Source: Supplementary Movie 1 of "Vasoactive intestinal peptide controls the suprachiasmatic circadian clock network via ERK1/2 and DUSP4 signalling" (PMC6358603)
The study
The authors keep slices of mouse SCN, the brain's central circadian pacemaker, in organotypic culture, add the neuropeptide VIP, and ask how it acts on the clock at the level of genes, single cells and the whole circuit.

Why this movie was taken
It is the camera recording of one slice before and after VIP, used to look at clock reporter expression across the tissue. The slice carries PER2::LUC, the clock protein PER2 fused to firefly luciferase, so grey-level brightness reports PER2 through emitted light, with luciferin in the medium. Single panel, one channel, no colour code; the blue text "VIP" marks the treatment. In the matching figure VIP was 10 µM; the movie's own dose is not stated. The methods give one CCD image per hour, so 210 frames would be nearly nine days if none were dropped. No clock or scale bar is visible in the frames seen.

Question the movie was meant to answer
How does the level, timing and spatial pattern of PER2::LUC light across the SCN slice compare before and after VIP?

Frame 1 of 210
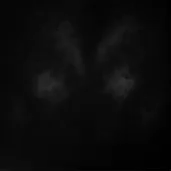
The slice contains the paired suprachiasmatic nuclei (SCN), which in the brain flank the third ventricle above the optic chiasm. Each neuron runs its own clock: CLOCK and BMAL1 switch on *Per* and *Cry*, and the PER and CRY proteins build up, repress their own transcription and are then degraded, closing a loop of about 24 h. PER2::LUC light follows the protein arm of that loop. From other work, neurons of the retinorecipient core release VIP, which acts through VPAC2 receptors and cAMP/Ca²⁺–CREB signalling to induce *Per* genes and keep the cells synchronous. Adding VIP to the whole slice will test whether a surge of this coupling signal resets, damps or reorganises the circuit.

No "VIP" label is present, so this is the untreated baseline. PER2 is low everywhere, and the slice is probably near its circadian trough, although one frame cannot separate low phase from low amplitude. The residual signal is regional and roughly mirror-symmetric: one patch on each side is brightest, a fainter band on each side converges toward the midline, and a barely visible group lies lateral to each patch. The patches therefore probably sit in the middle of each nucleus and the bands along its dorsomedial margin, but without an anatomical marker that is a guess. The uneven light suggests that regions differ in phase or PER2 level, and the coming cycles should show which.

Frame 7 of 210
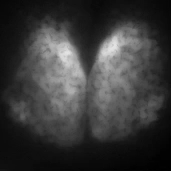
The clock has entered its rising phase: over about six hours, with no VIP added, PER2 accumulates throughout both nuclei. This confirms that frame 1 was a trough in phase, not a weak rhythm. CLOCK:BMAL1-driven *Per2* transcription presumably came first, with PER2 protein following after translation.

The rise is staggered. Cells along the dorsomedial edges, beside the dark ventricular cleft, climb first and remain brightest, and small groups at the far lateral margins also brighten early. The two central patches that were bright at the start change little over the first frames, then climb with the surrounding tissue and are overtaken by it. Their high starting level could be PER2 left from a late-phase previous cycle, or a level that simply never falls as far as elsewhere; one rise cannot tell these apart.

In other SCN slices, a dorsomedial lip of cells likewise leads a daily PER2::LUC phase wave (PMC7341843). The near-mirror timing suggests that both nuclei share this organisation, giving a baseline pattern against which to judge VIP.

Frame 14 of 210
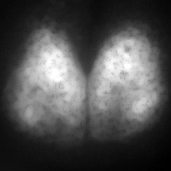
PER2 passes its first baseline peak and starts to fall, with still no VIP added. Light over both nuclei is strongest near frame 12, roughly eleven hours after the opening low if frames are hourly, then drops clearly by frame 14. Display saturation hides the exact peak in the brightest cells. *Per2* transcription is presumably now repressed by PER–CRY, while PER2 already made is being cleared; in other work, CK1 phosphorylation of PER2's degrons marks it for proteasomal degradation (PMC11223080).

The staggering persists through the turn. The dorsomedial edges that led the rise peak near frame 9 and dim first, the deep dorsal tissue peaks near 12, and the lateral and ventrolateral tissue near 13. The outermost lateral groups fade as cells just medial to them brighten, and these ventrolateral patches still stand out at frame 14. Cells keep their places, so this inward shift is a phase wave, not migration. The most ventral tissue is comparatively dim and peaks near frame 11, a little before the tissue as a whole, so it is an early, low-PER2 region, not a late one. In other slices the ventral core likewise follows soon after the dorsomedial lip (PMC7341843).

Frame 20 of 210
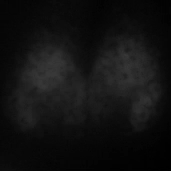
With no VIP added, both nuclei clear most of their PER2 within about six hours, if frames are hourly. Light falls in every frame, by nearly 30% per frame at its fastest, so loss outpaces synthesis nearly everywhere and PER2 halves in about two frames. Repression of *Per2* alone could not darken the tissue this fast unless the existing PER2 were also short-lived, so ongoing degradation is probably setting the pace.

The fall keeps its spatial order. Tissue along the ventricular cleft and the dorsal tips goes dim first, while the last PER2 remains deep in each dorsal nucleus and in the ventrolateral groups. The residual maximum also shifts laterally, especially in one nucleus, toward the central patches that stood out at the start. The ventrolateral glow extends further ventrally as its first-bright cells fade, again consistent with a phase wave.

Central-ventral tissue darkens without a delayed peak, as expected if its cycle is low in PER2 and not late.

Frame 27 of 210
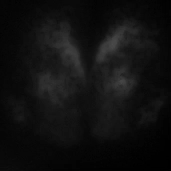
The circuit passes through its trough and starts a second cycle, still without VIP. PER2 keeps falling to about frames 23–25, then climbs quickly by frame 27, presumably as falling PER–CRY repression frees CLOCK:BMAL1 to drive *Per2* again. The dorsomedial cells lining the cleft lead once more, turning up one to two frames before most of the tissue, and the far lateral groups reappear outside the ventrolateral cells that faded last. This repeat shows that the phase order belongs to the circuit. Frame 25 closely resembles frame 1, with central patches brighter than the medial bands, giving a period of about 24 frames, as expected if frames are hourly.

The central patches never clear: at the trough they stay roughly two to four times as bright as other tissue. One patch turns up again from about frame 23, the other not until after 25. Leftover PER2 alone cannot explain a patch that brightens this early, so some cells there probably keep making PER2, either with a distinct phase or with weaker repression. Ventral tissue is also rising again by frame 27, though it remains dim.

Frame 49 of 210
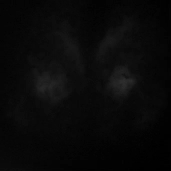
The circuit completes a second untreated PER2 cycle and returns to its trough. PER2 rises steeply by frame 31, is high across both nuclei at frames 34–38 with its maximum near 36, and is almost cleared by frame 45. Frame 49 closely repeats frames 1 and 25, down to the central patches and faint medial bands, so the baseline stays at 24 frames per cycle with its spatial order intact. That stability implies the cells remain coupled, probably through their own VIP among other signals.

The dorsomedial and far-lateral cells lead again, and the maximum then moves deeper into each dorsal nucleus and to the ventrolateral groups.

The central patches peak with the rest of the tissue, near frame 36, so they are neither early nor late at their maximum. What sets them apart is the trough: they hold about twice or more the light of other regions, and in one nucleus they reach their low about two frames before most of the SCN. Between frames 45 and 49 they stand out mainly because the tissue around them goes on darkening. Incomplete repression or a local mix of phases could each give such a shallow trough. Ventral tissue brightens clearly by frame 34 and fades by frame 38, confirming that it cycles early.

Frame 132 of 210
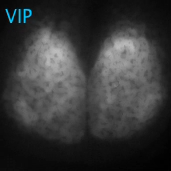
VIP drives PER2 up across both nuclei, then keeps the circuit from clearing it. The label appears at frame 109, close to the expected fifth peak near 107–108, yet PER2 keeps climbing to about frames 113–114, reaching about 1.5 times the previous peak, with the brightest tissue saturated. Light already steps up at frame 107, so handling or a skipped capture around dosing blurs the exact onset. Probably VPAC2 signalling through cAMP/Ca²⁺ and ERK to CREB adds *Per2* transcription just as PER–CRY repression should take over; in another slice from this study, a CRE reporter saturates soon after VIP and stays raised for days.

The fall is then slow, 3–6% per frame against nearly 30% before treatment, and every region still glows at frame 132. At the predicted trough, near frame 120, both nuclei remain bright. Persistent synthesis could explain this, as could cells drifting out of phase, or partly a luciferin effect of the addition.

The regions now diverge. The cleft-side dorsomedial cells gain least, dip early, then hold a plateau until about frames 124–126 before falling. Central and medial tissue gains more and loses more, down to about 40–45% of its high by frame 132, leaving the deep dorsal tissue brightest. The two central patches reach their maximum last, near frames 115–116.

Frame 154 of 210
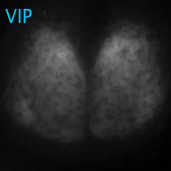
The clock keeps cycling under VIP, but shallowly and out of step with its untreated timetable. Over these 22 frames, just under one baseline cycle, total PER2 stays almost level until about frame 143, then declines by about a third to frame 154. By the 24-frame rhythm, frame 145 should be a dark trough and 154 close to a peak. The tissue as a whole does nearly the reverse, so VIP has shifted or lengthened the cycle in much of it as well as raising PER2.

The plateau hides regional turnover. Deep dorsal cells dim steadily after frame 132, while central, medial and ventrolateral tissue leaves a trough near 131–134 and peaks near 140–144. The cleft-side dorsomedial cells do the opposite: they are at their low near frames 141–142 and rise to a small peak of their own near 150–153, while the rest falls. They lie close to their old timetable. At frame 154 they stand out because of this local peak, whereas the ventrolateral groups are simply fading less completely than their neighbours.

Peaks spread across regions flatten the total light, so altered phase relationships contribute to the damping. The swing is also small within each region, so weaker rhythms in single cells, or mixed phases among neighbours, probably add to it. The lower overall light could reflect fading VIP induction or falling luciferin.

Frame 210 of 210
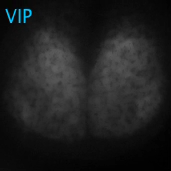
Long after VIP arrives, the circuit still oscillates on a shifted, flattened rhythm. Total PER2 peaks near frame 168, falls to a low near 182, peaks again near 193 and is low once more by about 208. The lows are about 26 frames apart and the last two peaks about 25, slightly longer than the 24-frame baseline. No dark trough returns: even the lows keep about four times the light of untreated troughs. Extending the baseline would put a trough near 192–193, so the tissue as a whole is roughly in antiphase.

Two regional rhythms lie underneath. Central, medial and ventrolateral tissue peaks near frames 167–170 and 192–194. The cleft-side dorsomedial cells and dorsal tips peak about seven to eight frames later, near 173–176 and 197–200, giving the focal dorsomedial maximum seen at 174–180 and 200–204 as ventral tissue dims. These are local peaks near the dorsomedial cells' own old schedule. Between the two territories the deep dorsal tissue barely oscillates, as expected where cells of both phases mix or overlap in light.

The cleft-side lead has not returned, so coupling relationships probably remain altered. In other work, excess VIP reduces synchrony among SCN cells (PMC8081951). Weaker single-cell rhythms remain possible, because the swing is also small inside the central tissue, and luciferin decline may contribute to the lower light.

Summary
Coupled SCN neurons each run a loop in which CLOCK:BMAL1 drives *Per*/*Cry*, and PER–CRY represses it until degraded. Before VIP, four PER2 peaks come about 24 frames apart (near frames 12, 36, 60 and 83), separated by dark troughs. Cleft-side cells peak first, ventral tissue next and lateral tissue last, about four frames after the cleft; far-lateral groups also rise early. Peak light shrinks by about a tenth each cycle, so some decline precedes treatment.

VIP (label from frame 109) arrives at the top of the fifth rise. PER2 climbs to about frames 113–114, roughly 1.5 times the previous peak, probably through VPAC2 and cAMP/Ca²⁺–CREB, and the tissue is still bright at frame 132. Another slice from the study shows a CRE reporter saturating after VIP and staying raised for days, which fits sustained drive. Later cycles are shallow, and no dark trough returns.

The late tissue holds two rhythms. Central, medial and ventrolateral tissue peaks near frames 140–144, 167–170 and 192–194, eleven to thirteen frames behind its old timetable (an advance of similar size cannot be excluded). Cleft-side dorsomedial tissue peaks near 150–153, 174–176 and 199, close to its own. Deep dorsal tissue between them is nearly flat.

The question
Partly answered. Level: VIP first raises PER2 (frames 109–132), then leaves lower peaks and higher troughs; compare frames 84 and 96 with 193 and 208. Falling luciferin could lower peaks but would not by itself raise troughs.

Timing: a rhythm persists, with about 25 frames per cycle centrally and 24–24.5 beside the cleft, but most of the tissue is shifted by about half a cycle.

Pattern: the early dorsomedial lead gives way to a wide dorsomedial–central phase split, in both nuclei. This split explains only a small part of the damping: the swing within small patches of tissue also falls by about four-fifths.

The limits are one slice, no vehicle control, saturated peaks and unstated dose. Light jumps at frames 77 and 107 suggest skipped captures or handling, so frame timing is approximate. Light this coarse also cannot separate weaker single-cell rhythms from neighbouring cells drifting apart.

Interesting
First, dorsomedial and central tissue have split into two phase groups. Cleft-side peaks precede central ones by about 2–3 frames before VIP, but trail them by about 8–11 frames at first and about 7 later. VIP may reset one population more than another, and the groups may be slowly drawing together. Fairly sure of the split, which is similar in both nuclei; less sure of the narrowing. Test with single-cell phase maps, longer recordings and vehicle controls.

Second, the response to VIP is uneven. The post-VIP peak is about 1.2 times the preceding one in cleft-side cells but 1.4–1.7 times in central and lateral tissue, where saturation may hide more. Cleft-side cells were already past their peak phase, yet far-lateral cells, which also rise early, respond strongly, so phase alone may not explain it. In other work VPAC2 cells lie mainly across the dorsal shell (PMC7341843), so receptor number at the cleft edge is worth mapping. The difference is clear, the cause uncertain; test by dosing at several phases, with VPAC2 antagonists.

Third, central patches outshine other tissue at baseline troughs (frames 1, 25 and 49) and reach their VIP maximum last. They peak with the rest before VIP, so they are neither simply early nor late; incomplete repression or mixed phases would fit. Low confidence; test with single-cell imaging plus VIP and GRP markers.

